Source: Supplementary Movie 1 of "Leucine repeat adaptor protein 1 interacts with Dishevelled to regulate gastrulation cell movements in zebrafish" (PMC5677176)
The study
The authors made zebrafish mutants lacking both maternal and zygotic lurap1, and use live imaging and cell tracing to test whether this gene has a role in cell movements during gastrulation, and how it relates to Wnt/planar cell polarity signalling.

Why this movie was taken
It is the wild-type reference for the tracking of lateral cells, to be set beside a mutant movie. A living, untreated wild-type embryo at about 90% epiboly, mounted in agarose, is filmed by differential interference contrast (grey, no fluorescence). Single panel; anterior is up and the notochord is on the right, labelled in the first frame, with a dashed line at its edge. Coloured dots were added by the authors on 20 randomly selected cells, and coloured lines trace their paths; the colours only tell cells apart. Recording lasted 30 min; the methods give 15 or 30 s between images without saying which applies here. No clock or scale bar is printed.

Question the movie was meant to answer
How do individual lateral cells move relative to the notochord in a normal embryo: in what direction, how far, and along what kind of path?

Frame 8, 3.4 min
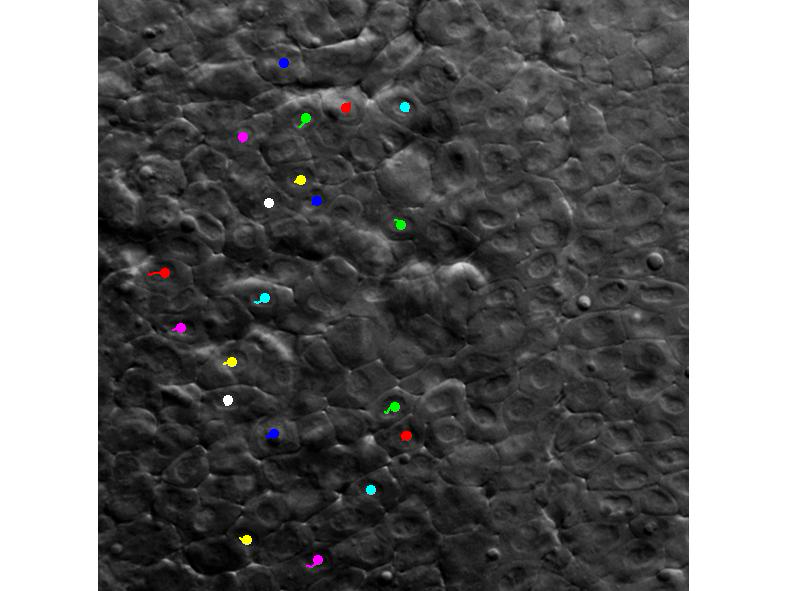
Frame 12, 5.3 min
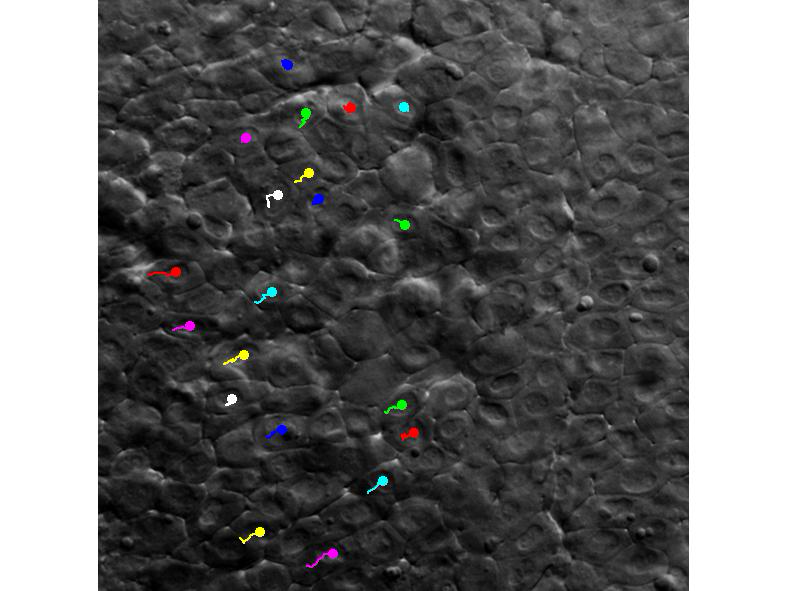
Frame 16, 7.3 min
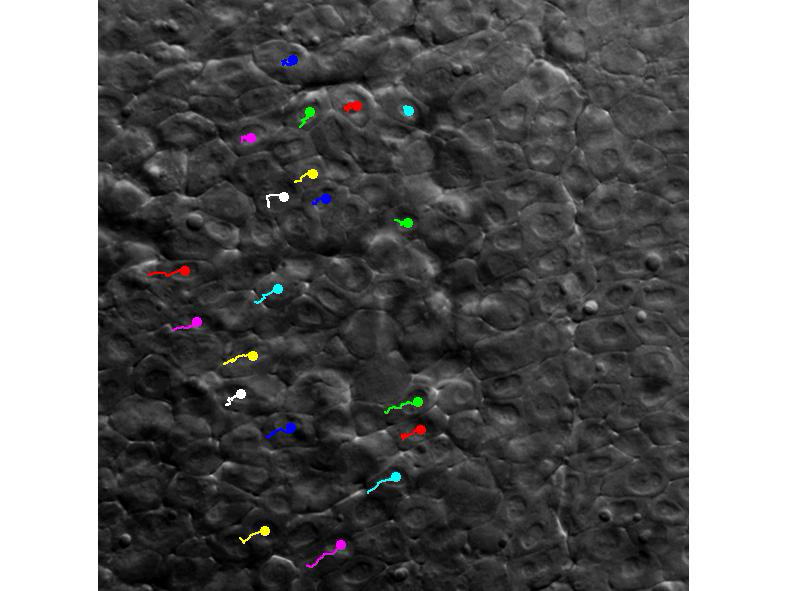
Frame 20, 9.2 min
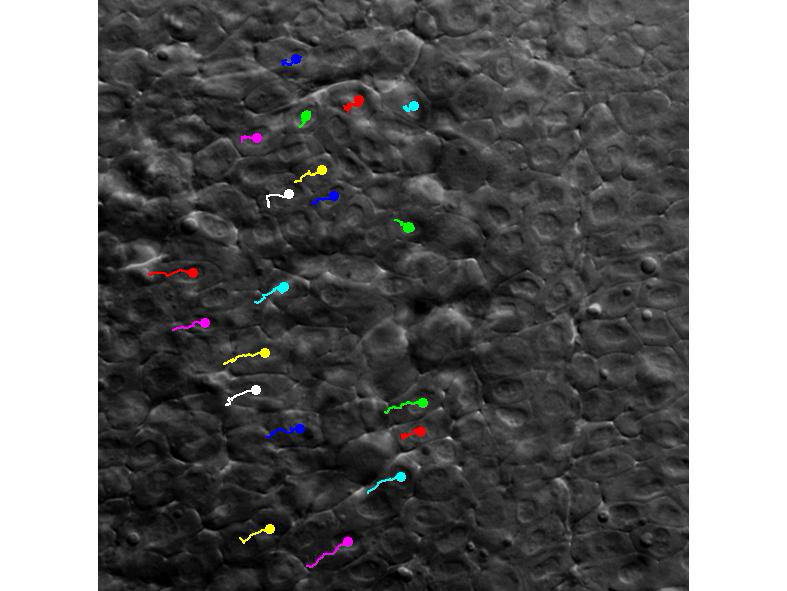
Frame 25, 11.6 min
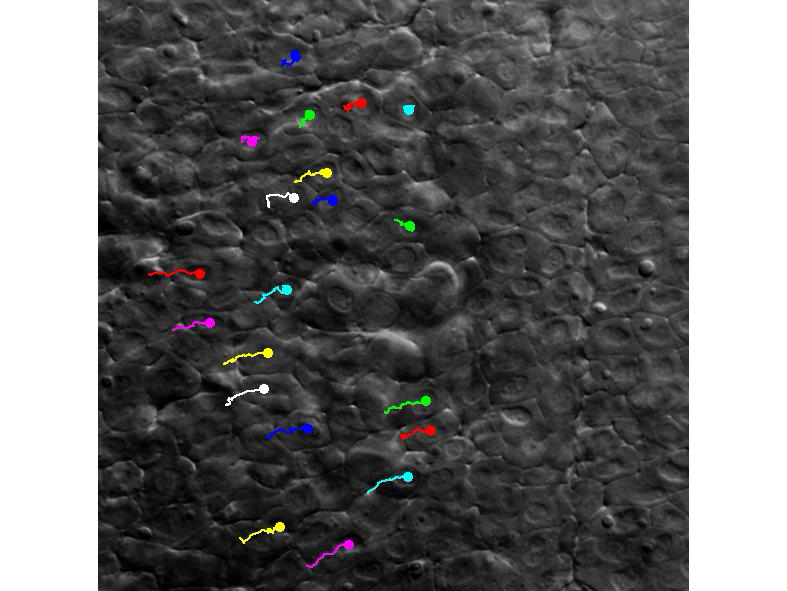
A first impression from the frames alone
Tracked neighbours realign from oblique to head-to-tail and their axial gap nearly doubles: a possible intercalation the notes missed. In the frames, the anterior member starts lateral to and obliquely ahead of the posterior-medial member. It catches up mediolaterally, and by 30 min the two lie almost level mediolaterally. Their head-to-tail spacing, judged from the marks, grows to roughly 1.8 times its starting value. It fluctuates, including the partial reclosing near 19 min, but the net gain lasts. The lateral follower closes on the posterior-medial member mediolaterally, runs onto its old path, and turns slightly anteriorly after about 27 min, toward the side of the opening gap. Mediolateral intercalation is known to separate former neighbours along the axis in this way. That a cell has entered the gap is inference, because the junctions are not resolved well enough. This qualifies the notes' statement that tracked cells show no rearrangement.

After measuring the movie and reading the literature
Two neighbouring cells realign; no cell seen between
In a normal zebrafish embryo, one pair of neighbouring cells moving toward the midline turns from diagonal to head-to-tail and spreads apart, but no cell is seen squeezing between them, and much of the time their border is too faint to read.

First, what failed: the test that would settle this, a border visible throughout, could not be completed. A single clear line between the two cells was readable in 10 of 32 sampled frames; 22 were ambiguous. There is one optical plane and no membrane label.

The movie shows wild-type lateral cells converging toward the notochord. The first reader singled out three marked neighbours and proposed that two were parted along the head-tail axis by an intercalating cell.

The geometry is real. The anterior (yellow) cell begins 18 px lateral to and 22 px ahead of the posterior (blue) cell and ends level with it, 41 px ahead. The axial gap grows 1.88-fold, but distance between centres only 1.45-fold, as much of the change is rotation of an oblique pair. Jitter is about 1 px per marker. Uniform tissue stretching predicts almost none of it. The pair is nevertheless selected: 1 of 13 close pairs gains this much axially, and 14% of all pairs change axial offset as much.

The gain is uneven: about 1.4-fold through the middle of the film, with 'near doubling' only in the last 3 minutes. The follower's anterior turn is mainly one marker step. A dot-independent tracker gives a smaller gain, about 1.6-fold, and failed on 2 of 5 cells.

For intercalation, a cell must be seen between the pair. None is seen in 0 of 32 frames examined by eye, and the follower's marker ends about 31 px lateral of both. In frames 40-44 the follower appears to stop at the lateral end of the interface; in frames 60-63 its tip is not resolved. The display does show cell borders and corners beside another separating pair, but no completed insertion served as a full positive control.

A mutant pair is informative: its offset closes from 36 to 9 px by frame 30 with a border visible between the two cells. Realignment therefore does not require an inserted cell. A rescue pair realigns too. One pair was examined in each movie, so no genotype comparison is made.

The paper prints these tracks in Fig. 2a,b and mutant and rescue tracks in Supplementary Fig. 5, but analyses only net convergence. Neighbour separation by mediolateral intercalation is stated as established.

The best reading, about 65%, is ordinary sliding and reshaping of cells in contact. The realignment is confirmed; the intercalation is not supported, though a starting wedge in the last minutes is not excluded. Cause was not tested.

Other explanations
1. Intercalation by the white follower. For: it closes on blue and its front points at the cleft; 22 of 32 frames are unreadable for the border, and in 60-63 its tip is unresolved. Against: 0 of 32 frames show a cell between; its marker stays about 31 px lateral; the turn is mainly one marker step. Starting wedge about 15%; completed insertion about 3%.
2. Marker placement or focus as the main cause. For: jumps at frames 33-35 and 56-57; final 9 px as local focus fades; the dot-independent tracker gives less. Against: the gap stays about 1.4-fold through frames 37-56, and the texture tracker agrees in direction. About 15%.
3. Uniform tissue strain. Against: affine fits to the other 18 cells, or to nearby cells, predict (19.6, 21.2) or (21.9, 25.5) px, observed (1.7, 40.7). For: residuals of other cells are about 11 x 8 px, so this pair is an extreme but not isolated. About 2% as sole cause.
4. Different depths, never neighbours: nuclei of both are visible in the same plane early on, which argues against it, but no z-stack exists. Not excluded; it could coexist with 1 or 2.

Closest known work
PMC5319674 (opened) is nearest: it states that during mediolateral intercalation cells separate anterior and posterior neighbours and align one after another along the axis. Same: head-to-tail alignment with axial separation. Differs: intercalation is the stated cause there; here no inserted cell is seen. PMC7250581 (opened): intercalation between anterior and posterior neighbours, mainly neuroectoderm. PMC6023614 (opened): notochord intercalation and lateral mesendoderm migration. PMC4022452 (opened): neural plate; only background matched. Yin et al. 2008 (J Cell Biol) is probably closer by title but was seen only as a citation; an id tried from memory was not available. Left as new: one example pair, no new principle.

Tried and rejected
My first reading, that the shared border was clear at frames 4-11 and 29-36 and that 57-63 were unreadable, was narrowed after scoring 32 unretouched crops. Inpainted crops are not relied on for contact. The yellow-to-blue kymograph did not resolve the border. Cell-height estimates by eye from a check were dropped. The texture tracker failed on 2 of 5 cells. Some automatic mutant tracks are wrong, so no wild-type versus mutant rate is claimed. One drift measurement crashed and was redone.

